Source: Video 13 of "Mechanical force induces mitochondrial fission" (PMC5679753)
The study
The authors ask how mitochondria in cultured cells cope with mechanical stress, using intracellular bacteria, an atomic force microscope tip, or growth on uneven surfaces.

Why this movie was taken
It is part of testing whether the endoplasmic reticulum (ER) matters in the uneven-surface assay. U2OS KERMIT cells, stably expressing mitochondrial matrix-targeted BFP (mtBFP) and the ER marker Sec61β-GFP, were grown on pieces of vinyl record, which have flat ledges and grooves. They were transfected to overexpress ATL1-K80A, a GTPase-dead dominant-negative Atlastin that stops ER tubules fusing with each other. Green is ER; red is taken to be mitochondria. Left: overview, with a blue dashed line at the beginning marking the groove edge. The white box is enlarged at right: colour merge above, inverted grey below (apparently mitochondria). Arrowheads mark sites chosen by the authors. The clock, apparently min:s, runs from –9:20 to 07:11 in the frames supplied; zero is an event chosen by the authors. Scale bar length is not stated for this movie.

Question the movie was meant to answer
When the ER network is perturbed, what do mitochondria near the groove edge do over time, and where is the ER relative to them?

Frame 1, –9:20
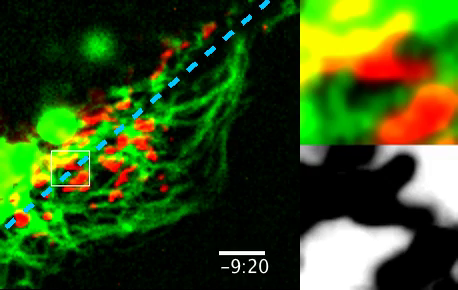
This U2OS cell lies across the edge of a vinyl groove, where the change in height may bend or squeeze its mitochondria. Mitochondria normally fuse and divide continually. In other work, ER tubules wrap around future division sites, and actin and the dynamin-like GTPase Drp1 help to narrow and cut the organelle there. Atlastin normally fuses ER tubules into a network of three-way junctions. Overexpressing ATL1-K80A blocks that fusion, so the movie asks how mitochondria at the edge behave beside a poorly connected ER, and whether ER still meets them.

The ER already looks perturbed: Sec61β-GFP marks long, sparsely branched tubules that sweep toward the cell margin in bundles, as expected when Atlastin is inhibited and tubules probably align along microtubules. Denser ER lies toward the cell interior; the large round Sec61β-rich bodies there could be membrane accumulations or out-of-focus material. Mitochondria are mostly short and stubby and gather on both sides of the edge, so some fragmentation or clumping precedes the filmed event. In the enlarged region, a branched mitochondrion overlaps ER along one side and reaches a neighbour at its other end. The saturated inverted view cannot show whether the two are fused or merely touching.

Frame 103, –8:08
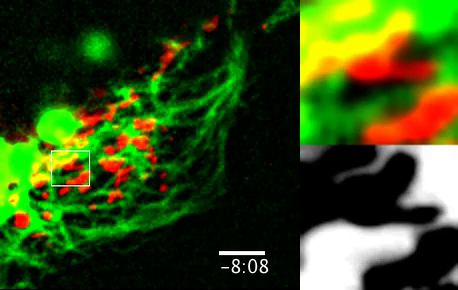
The boxed mitochondrion is loosening its contacts with its neighbours, while its own body stays continuous. Its side arm, which had met the lower neighbour, weakens in matrix signal at –9:36, recovers by –9:44, and now ends in a free, rounded tip with a narrow mtBFP-poor gap beyond it. The neighbour has stretched alongside, away from that contact. Above, a cleft has deepened between the boxed mitochondrion and the one lying against it, so part of what looked like a single branched organelle is probably two closely packed ones.

No steadily thinning neck precedes the loss of contact, so touching mitochondria sliding apart, probably through motor or cytoskeletal movement, explains it more simply than division. The arm's brief fade and recovery shows that matrix signal can drop here without a cut. Fission too fast or too small to resolve remains possible.

Sec61β-GFP tubules beneath the arm have rearranged and still lie between it and the lower neighbour. Poorly connected ER therefore remains mobile and close to mitochondria, but proximity alone does not show that it drives their separation. Elsewhere, the long ER bundles largely persist.

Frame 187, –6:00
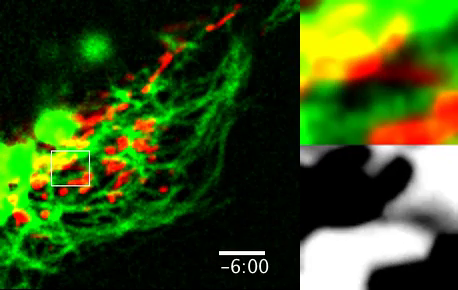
The boxed mitochondrion's side arm becomes thinly connected at its base while its tip is held against the lower neighbour. A weak mtBFP stretch forms near the base from –8:16; its signal falls by roughly half over the next minute or so, with partial recoveries. The outer arm stays bright until the last 8-second step, when the whole arm turns to a blur. The tip meets the neighbour from about –8:24 and, from –7:04 onward, lies against it almost continuously.

An arm held at both ends may be stretched, thinning its matrix, and an early constriction would look similar. The final fade strikes the whole arm at once with no departing fragment, which fits tilting out of focus at the uneven groove edge, so fission is unproven. The cleft above has partly closed.

Sec61β-GFP ER still runs between arm and neighbour but does not clearly cross the weakened stretch. Near the upper cell margin, mitochondria have drawn out into slender rods, probably pulled along microtubules, so ATL1-K80A has not abolished their movement or elongation. ER bundles there have splayed slightly.

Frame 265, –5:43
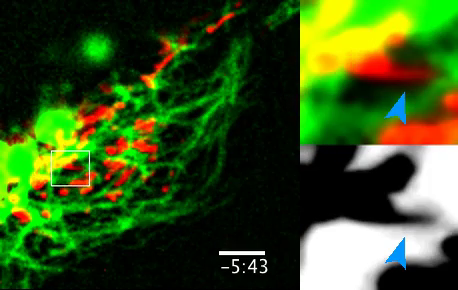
The side arm of the boxed mitochondrion survives and thickens at its base once it comes away from the lower neighbour. Its matrix signal returns within 8 seconds of the fade, so the earlier blur was probably a focus change at the uneven edge rather than loss of the arm. The tip then stays close to or against the neighbour until about –6:55, when the base is still weak and fluctuating. By –5:03 they have parted, and by –5:11 the base has filled in. By now mtBFP runs unbroken from the body into a thin, tapered arm, marked by the authors' arrowhead. A thin but continuous matrix connection fits these images better than completed division, though division followed by rapid refusion cannot be excluded.

The recovery after release suggests that tension between the two contacts helped to thin the base, though this is one occurrence. The taper could be stretching or an early constriction. Sec61β-GFP ER flanks the arm's tip and the space below it, but does not clearly cross the thinned part. The lower neighbour has drawn back, and the cleft above has reopened.

The clock's seconds count forward beneath the minus sign, making this interval about 1 min 43 s.

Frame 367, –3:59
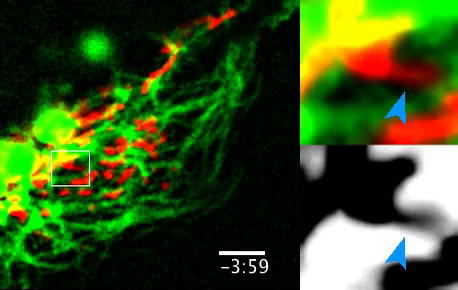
The boxed mitochondrion keeps its side arm for the whole interval, about 2 min 16 s on the forward-counting clock, so the thinning at its base has not progressed to visible division. The arm fades to a faint stub and regains a long taper at least four times, each fade lasting only one or two 8-second steps, and it ends the interval blurred. The base shows no steady loss of matrix signal. Such quick, reversible cycles are better explained by swaying through focus at the uneven edge, or by shifting matrix, than by steady constriction.

A hairline mtBFP-poor gap briefly opens between the body and the mitochondrion above, then closes. This favours two closely packed organelles over one branched organelle, though fusion at the end cannot be excluded. A notch also deepens on the body's underside, opposite the arm, and then partly fills, so the body itself is flexing.

Sec61β-GFP tubules shift in the space beneath the arm but do not clearly cross its base, which stays ER-poor. Near the upper cell margin, a mitochondrion bends and remains drawn out, probably along microtubules.

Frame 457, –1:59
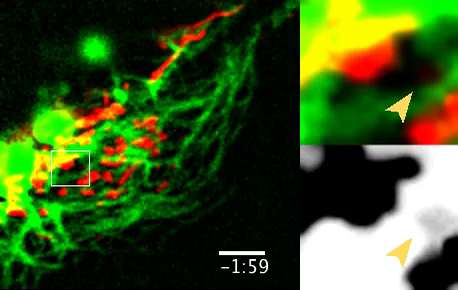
The boxed mitochondrion has probably divided at the base of its side arm, after a period of thinning. The arm stays joined until –1:43, still sharpening and blurring, but from about –2:23 its base carries roughly a third less matrix signal than before, while mitochondria nearby keep theirs. Then, between –1:43 and –1:51, a single 8-second step, the link vanishes, leaving a blunt-ended body and a detached mtBFP patch beyond a clear gap. In that step signal at the base disappears while the outer arm keeps about two-thirds of its own, which favours fission over defocus. The patch dims further by –1:59, so some of it may be leaving focus. The break falls 9–17 seconds before zero; the authors' arrowhead changes with it, so zero is presumably set by this event.

Sec61β-GFP ER lies below the former arm and beside the patch, but the base is ER-poor both before and after the break, at under a tenth of the boxed region's typical signal. Nearby ER therefore persists despite ATL1-K80A, although no tubule visibly wraps the site; a thin one could go unresolved. Drp1 may have made the cut, but it is unlabelled. The lower neighbour has also drawn back, so pulling could contribute.

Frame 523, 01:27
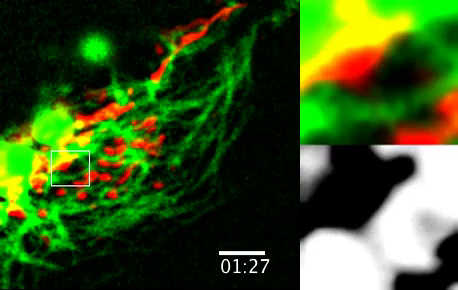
The division of the boxed mitochondrion now looks more secure: its former side arm stays apart from the body for most of the roughly 1 min 28 s since –1:59. The detached patch persists, and around 00:55 to 01:11 its mtBFP signal strengthens while the gap stays clear, as expected of a small daughter drifting through focus. One exception is a faint haze nearly bridging the gap at 00:23 and gone by 00:31. It could be blur, a thin surviving link or brief contact, so fission remains probable rather than proven. Haze also joins the patch to the lower neighbour at times, so the daughter may be touching it.

The body's cut end rounds and then slopes back from the gap, perhaps as membrane tension relaxes. By 01:27 a very weak mtBFP trace runs from its underside toward the lower neighbour, too faint to call fusion.

Sec61β-GFP tubules still run beneath the gap, with a strand becoming clearer there, but none visibly encircles the break. Near the upper margin, a slender mitochondrion and a stubbier one, already side by side at –1:59, stay together as one long chain with a narrow slit between them, by close alignment or fusion.

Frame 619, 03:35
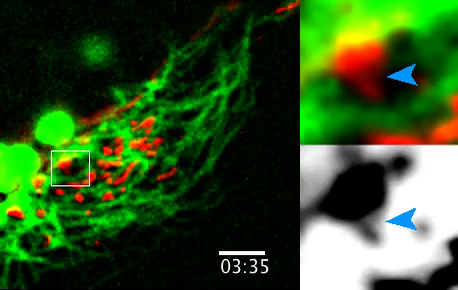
The boxed mitochondrion, after losing its first side arm, forms a second, weaker projection on its underside. The faint trace seen at 01:27 gives way to a short bud by 01:43, which is most compact near 02:07–02:15 and then varies in strength without steadily growing. At 03:35 it looks longer, tapering to a free tip short of the lower neighbour, but the focal plane changes at that moment, so sudden growth cannot be claimed. The authors' arrowhead points to its base, perhaps an emerging constriction, but the bud is still attached. Motor or cytoskeletal pulling could draw it out. A Sec61β-GFP tubule runs just beyond its tip, without clearly crossing the base.

Between 03:27 and 03:35 the focal plane apparently shifts in one step: mitochondria at the upper margin fade together while the Sec61β-rich bodies gain crisp edges. Their disappearance is therefore not biological. Before it, the chain at that margin had separated into distinct rods by about 03:11, so close alignment is likelier than complete fusion. The mitochondrion above mostly fades too, leaving the boxed body distinct, which supports two organelles stacked at different heights. The first arm's remnant stays separate across a clear gap in both planes, strengthening the case for fission there.

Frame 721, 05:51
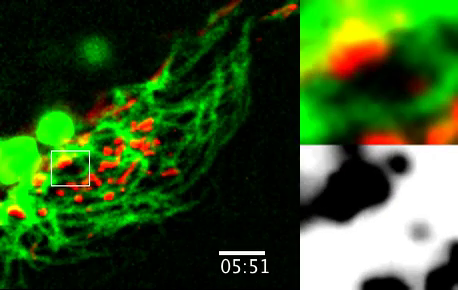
The boxed mitochondrion probably divides a second time, releasing the bud from its underside. At 03:59 the bud is attached through a base that holds less mtBFP than its tip, as expected of a narrowing neck. It fades at 04:07–04:15, returns, and is still faintly linked at 04:31. By 04:39 a compact piece sits across a clear gap from the smooth-edged body, where the authors' arrowhead changes again. The visible break thus takes a single 8-second step. The piece is much brighter than the bud just before it, so it also moved into focus as it separated, and a piece drifting in from another plane remains possible.

The daughter then moves quickly. At 04:47 it stretches beside the first arm's remnant, and by 04:55 the two overlap. At 05:03 a strand runs from there to the neighbour at lower right, and by 05:11 only one compact patch remains, near the remnant's old position. The daughter may have fused with the remnant or that neighbour, perhaps after transport along a microtubule, or left focus; the surviving patch could be either piece or both.

Sec61β-GFP ER runs below the bud and near the released piece, while the break itself is ER-poor. With ATL1-K80A expressed, division still seems to proceed beside ER; whether a fine tubule touched the neck is unresolved.

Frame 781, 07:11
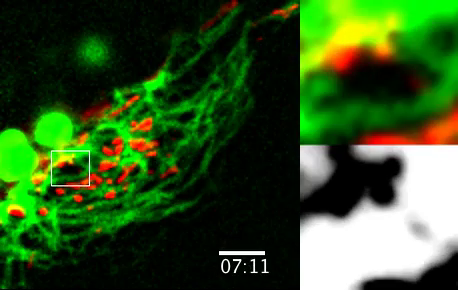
The boxed mitochondrion is reshaping again and may be heading for a third division, not completed by 07:11. A shallow notch appears on its underside at 06:23, largely smooths out at 06:31, then returns at 06:39 and deepens over the next 30 seconds until a rounded lobe hangs beside the main body. The mtBFP signal now forms two concentrations with a weaker stretch between them, but the lobe remains joined along its upper side, so a constriction, folding, or two overlapping mitochondria moving apart are all possible.

A small round mitochondrial profile beside the body joins it at 05:59–06:15, stands partly apart at 06:23–06:31, and is joined again from 06:47 onward. This could be repeated contact, late fusion, or the tip of one organelle moving through focus.

A small mtBFP patch still lies across a clear gap from the body at the place left by the first arm. It supports lasting separation, but since the second daughter passed through this place, the patch may be that piece or a fusion of both. A faint streak briefly reaches from it toward the lower-right neighbour.

Dense Sec61β-GFP signal overlaps the body's upper side, but the notch opens into an ER-poor space. ER therefore remains adjacent despite ATL1-K80A, without visibly wrapping the narrowing.

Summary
Mitochondria are shaped by motor pulling, contact, fusion and fission, with ER tubules normally marking many division sites. Here ATL1-K80A should block ER tubule fusion, and Sec61β-GFP shows long, sparsely branched bundles at –9:20, as reported for this mutant elsewhere (PMC5327485). These ER tubules remain mobile and close to mitochondria throughout. The seconds count forward beneath the minus sign, so filming starts about 8 min 40 s before zero.

At the groove edge, one mitochondrion keeps a side arm that thins at its base while its tip lies against a neighbour, recovers after release, and repeatedly fades and returns (–8:16 to –3:59). From –2:23 the base carries about a third less matrix signal, and between –1:43 and –1:51 the link disappears, making fission probable. The same body forms a bud (from 01:43), which probably separates between 04:31 and 04:39 and then runs into the first remnant. From 06:39 it forms a lobe that is still attached at 07:11. Meanwhile, mitochondria at the upper margin draw into long rods, so movement and elongation continue. Some mtBFP fading reflects focus, including an abrupt shift at 03:35.

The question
The movie answers this partly. With ATL1-K80A expressed, a mitochondrion at the groove edge probably divides twice, about 10 seconds before zero and at about 04:35. The clear gap from –1:51, kept through 04:39, supports the first division; the linked bud at 04:31 and separate piece at 04:39 support the second. The authors' arrowheads change at both moments, and in a companion movie the same code means before and after fission. Sec61β-GFP ER overlaps the body's upper side and runs below both breaks, but both break sites are ER-poor and no tubule visibly wraps them. That suggests extensive wrapping is unnecessary, but a fine or out-of-plane contact could be missed. One cell, with no flat-surface or control-ER comparison here, cannot show that the edge causes fission or that ER is dispensable.

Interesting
1. The side arm flickers reversibly for minutes, then its base stays weaker for about 90 seconds before a break lasting 8 seconds or less. Constriction may be slow and reversible, with scission a separate, rapid step. In other cells a thin mitochondrial tail likewise either retracts or divides from the body (PMC10998583). Confidence is moderate for the final thinning, low for reversible constriction, because focus changes could mimic recovery. Fast volumetric imaging with an outer-membrane marker and tagged Drp1 would test it.

2. One body probably divides twice within five minutes and then lobes again. It may sit at a persistent site of strain or remain loaded with fission machinery. Confidence is moderate for the divisions, low for the cause. Mapping division positions against edge distance in many cells, with and without Drp1, would separate these.

3. Neither break site shows visible ER, whereas ER crossed 82% of force-induced tail divisions in COS-7 cells with normal Atlastin (PMC10998583). Mechanical strain might replace ER constriction here, or a thin tubule may simply be unresolved. Confidence is moderate that the sites are ER-poor, low that ER is absent. Super-resolution imaging of ER and outer membrane at many edge divisions, with and without ATL1-K80A, would distinguish them.

